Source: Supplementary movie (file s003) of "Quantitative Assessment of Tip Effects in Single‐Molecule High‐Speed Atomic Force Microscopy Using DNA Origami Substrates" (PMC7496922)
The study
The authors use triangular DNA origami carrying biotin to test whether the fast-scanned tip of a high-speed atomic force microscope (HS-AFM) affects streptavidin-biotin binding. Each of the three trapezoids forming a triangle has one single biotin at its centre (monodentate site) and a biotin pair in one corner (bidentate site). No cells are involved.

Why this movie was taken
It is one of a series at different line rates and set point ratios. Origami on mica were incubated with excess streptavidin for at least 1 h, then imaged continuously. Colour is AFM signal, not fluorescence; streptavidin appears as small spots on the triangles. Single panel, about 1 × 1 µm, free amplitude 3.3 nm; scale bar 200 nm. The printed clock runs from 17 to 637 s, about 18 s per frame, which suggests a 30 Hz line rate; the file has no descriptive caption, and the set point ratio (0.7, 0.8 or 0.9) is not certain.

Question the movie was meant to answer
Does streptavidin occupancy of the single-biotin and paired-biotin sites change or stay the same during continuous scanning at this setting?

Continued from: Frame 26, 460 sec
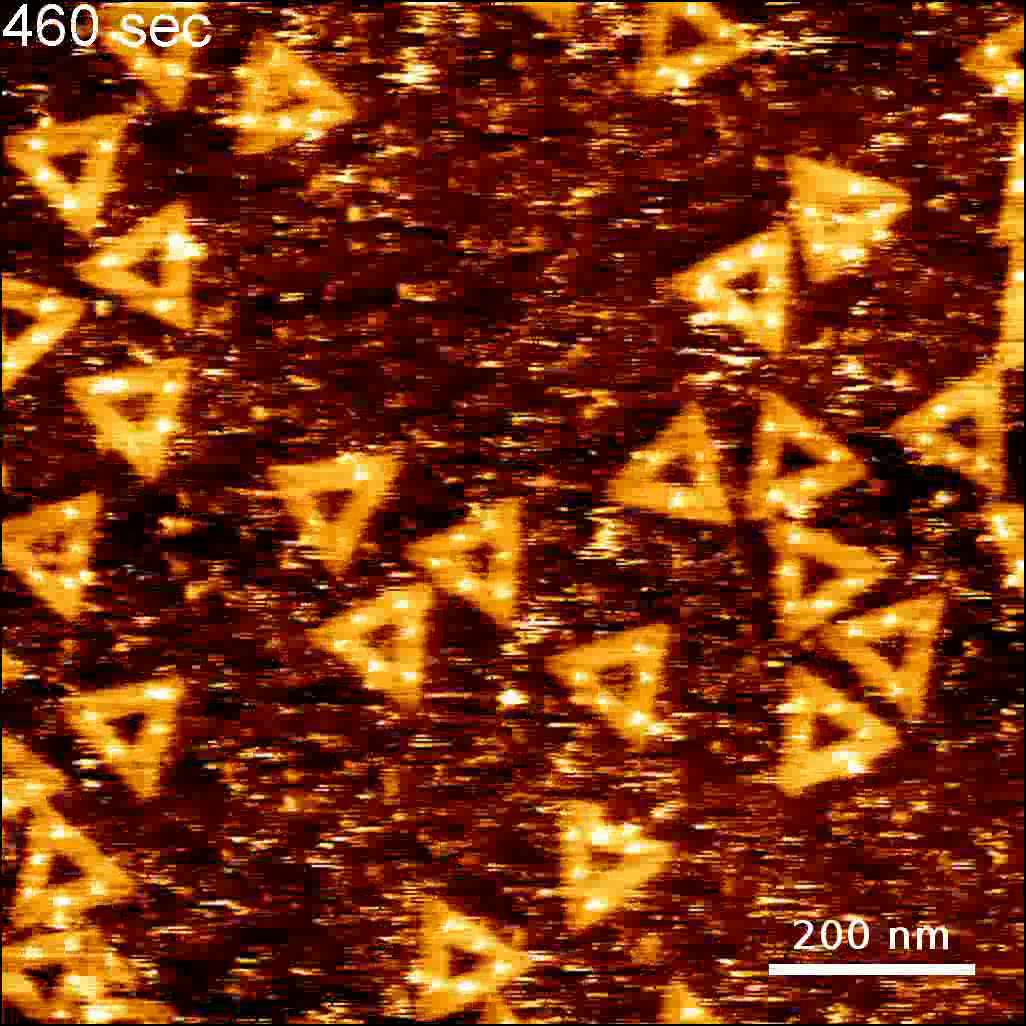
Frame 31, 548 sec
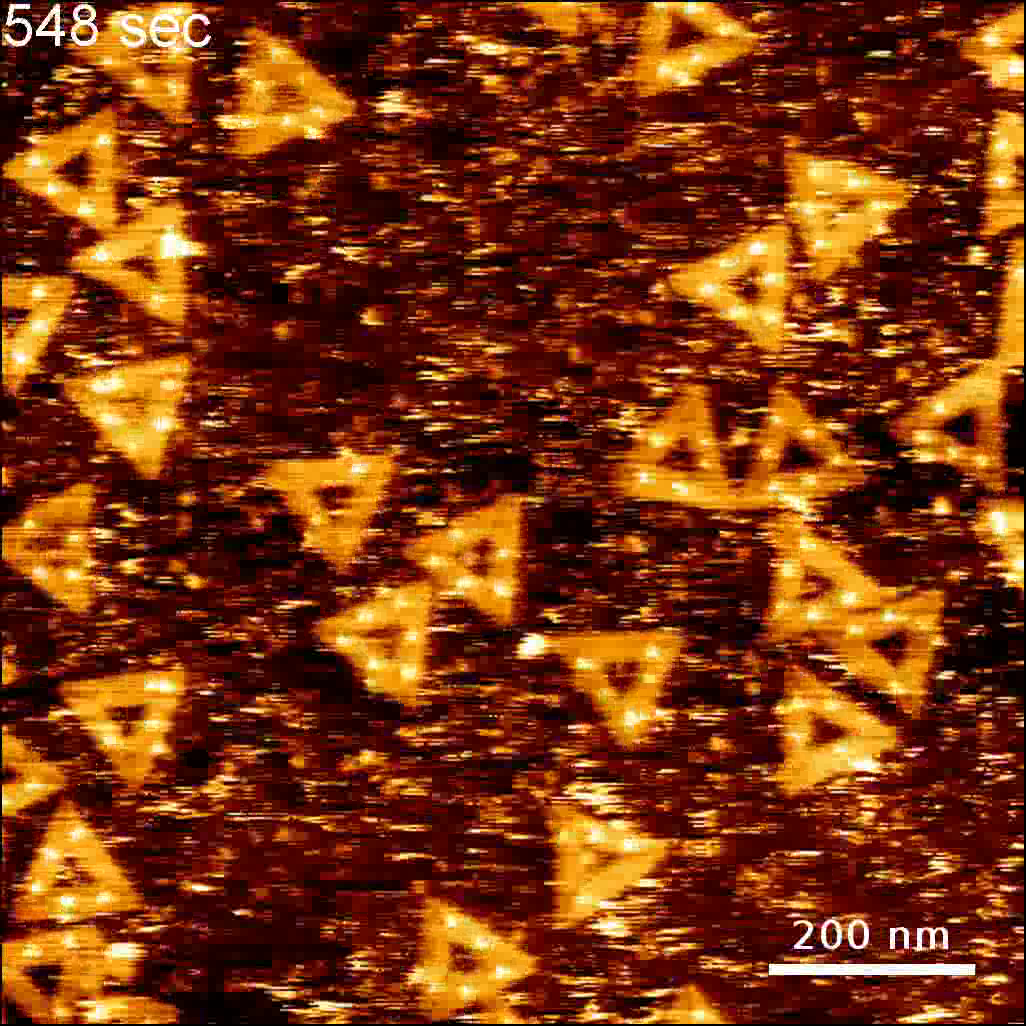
Streptavidin continues to leave a few sites while scaffolds shift between orientations. On the central origami, until now filled at all six sites, a paired-site spot present in earlier scans is gone at 495 s and absent through 548 s, with its five other spots in place and no turn. On the isolated origami below the centre, one single-biotin spot fades from 495 s. At the left edge of the field, an origami lacks one of its corner spots in the last scan. One emptied single-biotin site on a left-side triangle fills again at 513 s. Compared with 17 s, both site types now hold fewer tetramers: roughly 39 against 48 of 60 single sites, and 49 against 54 of 60 paired sites, on the 20 best-framed origami. The sparse triangle keeps its one bright corner spot.

The left-side triangle with a clear hole turned about 15° by 477 s, held that angle, then was back by 548 s, spots still present. The triangle near the top of the left side, tilted since 442 s, had returned to its usual angle by 513 s. In the right-hand cluster, the close pair realigned in the last scan so their base corners meet.

A bright particle, probably an aggregate larger than one tetramer, wandered tens of nanometres across mica and now lies beside an origami corner, weakly held or tip-pushed.

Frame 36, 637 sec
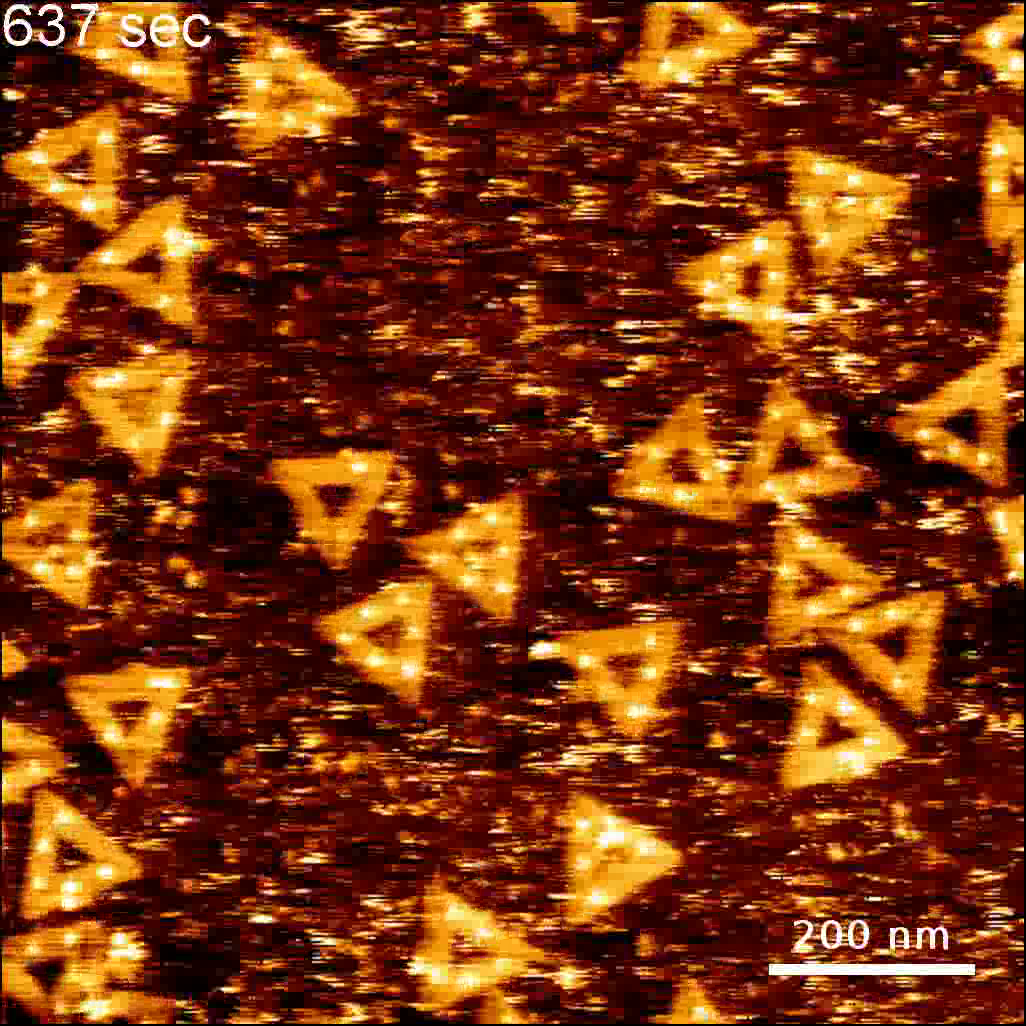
Over these last scans occupancy levels off below where it began, while the DNA keeps shifting on mica. The left-edge origami's lost corner spot stays absent, and a second mid-arm spot on the isolated origami below the centre has gone since 566 s. The other refills, with a clear spot from 601 s. The central origami's emptied paired site shows a spot again in the final scan only. The sparse triangle, which carried four clear spots in the first minute, keeps one bright paired-site spot and a fainter mid-arm one that is missing at 637 s.

In the right-hand cluster, the close pair had parted by 566 s and came back together after 601 s, so packing does not lock them. The left-side triangle with the clear hole swung about 10° at 584 s and was back by 601 s, whereas the one below it turned about 20° by 584 s and has held. Their remaining spots stay on them.

The aggregate remains beside its origami's corner, and a bright patch on bare mica lasted only one scan, fitting weakly held protein.

After more than 10 minutes, about 40 of 60 single-biotin sites remain filled against 48 at first, and about 49 of 60 paired sites against 54. Release and rebinding within one 18 s scan would go unseen.

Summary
Biotins at set positions on the DNA origami hold streptavidin tetramers. One biotin grips at each arm centre and two can grip at the corner site, while cations probably hold the DNA on mica. On the 20 best-framed origami, about 48 of 60 single-biotin sites and 54 of 60 paired sites were filled at 17 s. By the last scans about 40 and 49 were. Most tetramers stayed, but some left within one scan and did not return: a single-biotin site at 88 s, another at 300 s, and paired sites at 212 and 336 s. Others refilled, including one single-biotin site empty from 53 s until about 354 s. Streaks on bare mica persisted, consistent with mobile protein available for rebinding.

The scaffolds also moved. Individual triangles pivoted by about 10-30° from 35 s onward and several returned, as at 70 s, 424 s and 548 s. Turning rarely stripped spots, and several clear losses came from origami that had not turned. Mica contacts therefore seem to yield more readily than streptavidin-biotin, and release does not need scaffold movement.

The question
Largely answered for this movie: occupancy falls modestly at both site types. Single sites lost about 8-10 tetramers and regained at most one; paired sites lost about 8-9 and regained one or two. Sites that stayed filled kept nearly the same height contrast, so blurring does not explain the fall. Paired sites began fuller and ended fuller, but the losses are too few to show that single sites lose faster. On rectangular origami with excess streptavidin, others found about 80-90% occupancy at single-biotin sites and 94% at paired ones, and faster loss from single sites during washing (PMC11475364).

Whether the tip causes the loss remains open. A rough count in two other movies of the series, each about 10 minutes long, found no net loss at about 51 s per frame and a larger loss at about 12.5 s. That points toward scanning, but some origami there were poorly framed and the set points are unknown. Release and rebinding within 18 s would be invisible.

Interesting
1. Triangles turn and return, while their centres shift by only a few tens of nanometres. They may pivot around surviving cation bridges between favoured orientations. Too little magnesium is known to leave adsorbed origami mobile (PMC8399889). The rotation is clear; the mechanism is a guess. Varying magnesium, line rate and force would separate thermal motion from tip pushing.

2. Some emptied sites refilled, yet others stayed empty for minutes beside mobile protein: the mid-arm site lost at 300 s never refilled by 637 s. The biotin strand may have been pulled out with its streptavidin, or a protein with blocked pockets may have left the biotin damaged or hidden. Confidence is low. Pausing the scan and adding fresh streptavidin would show whether these sites can still bind; adding a replacement biotin strand would test strand loss.

3. The sparse triangle left of centre fell from four clear spots in the first minute to one bright paired site at 637 s, while the central origami beside it lost only one, which reappeared in the last scan. Chance could produce this, so confidence is low. Comparing losses per origami across many repeats would show whether some scaffolds hold protein less well.

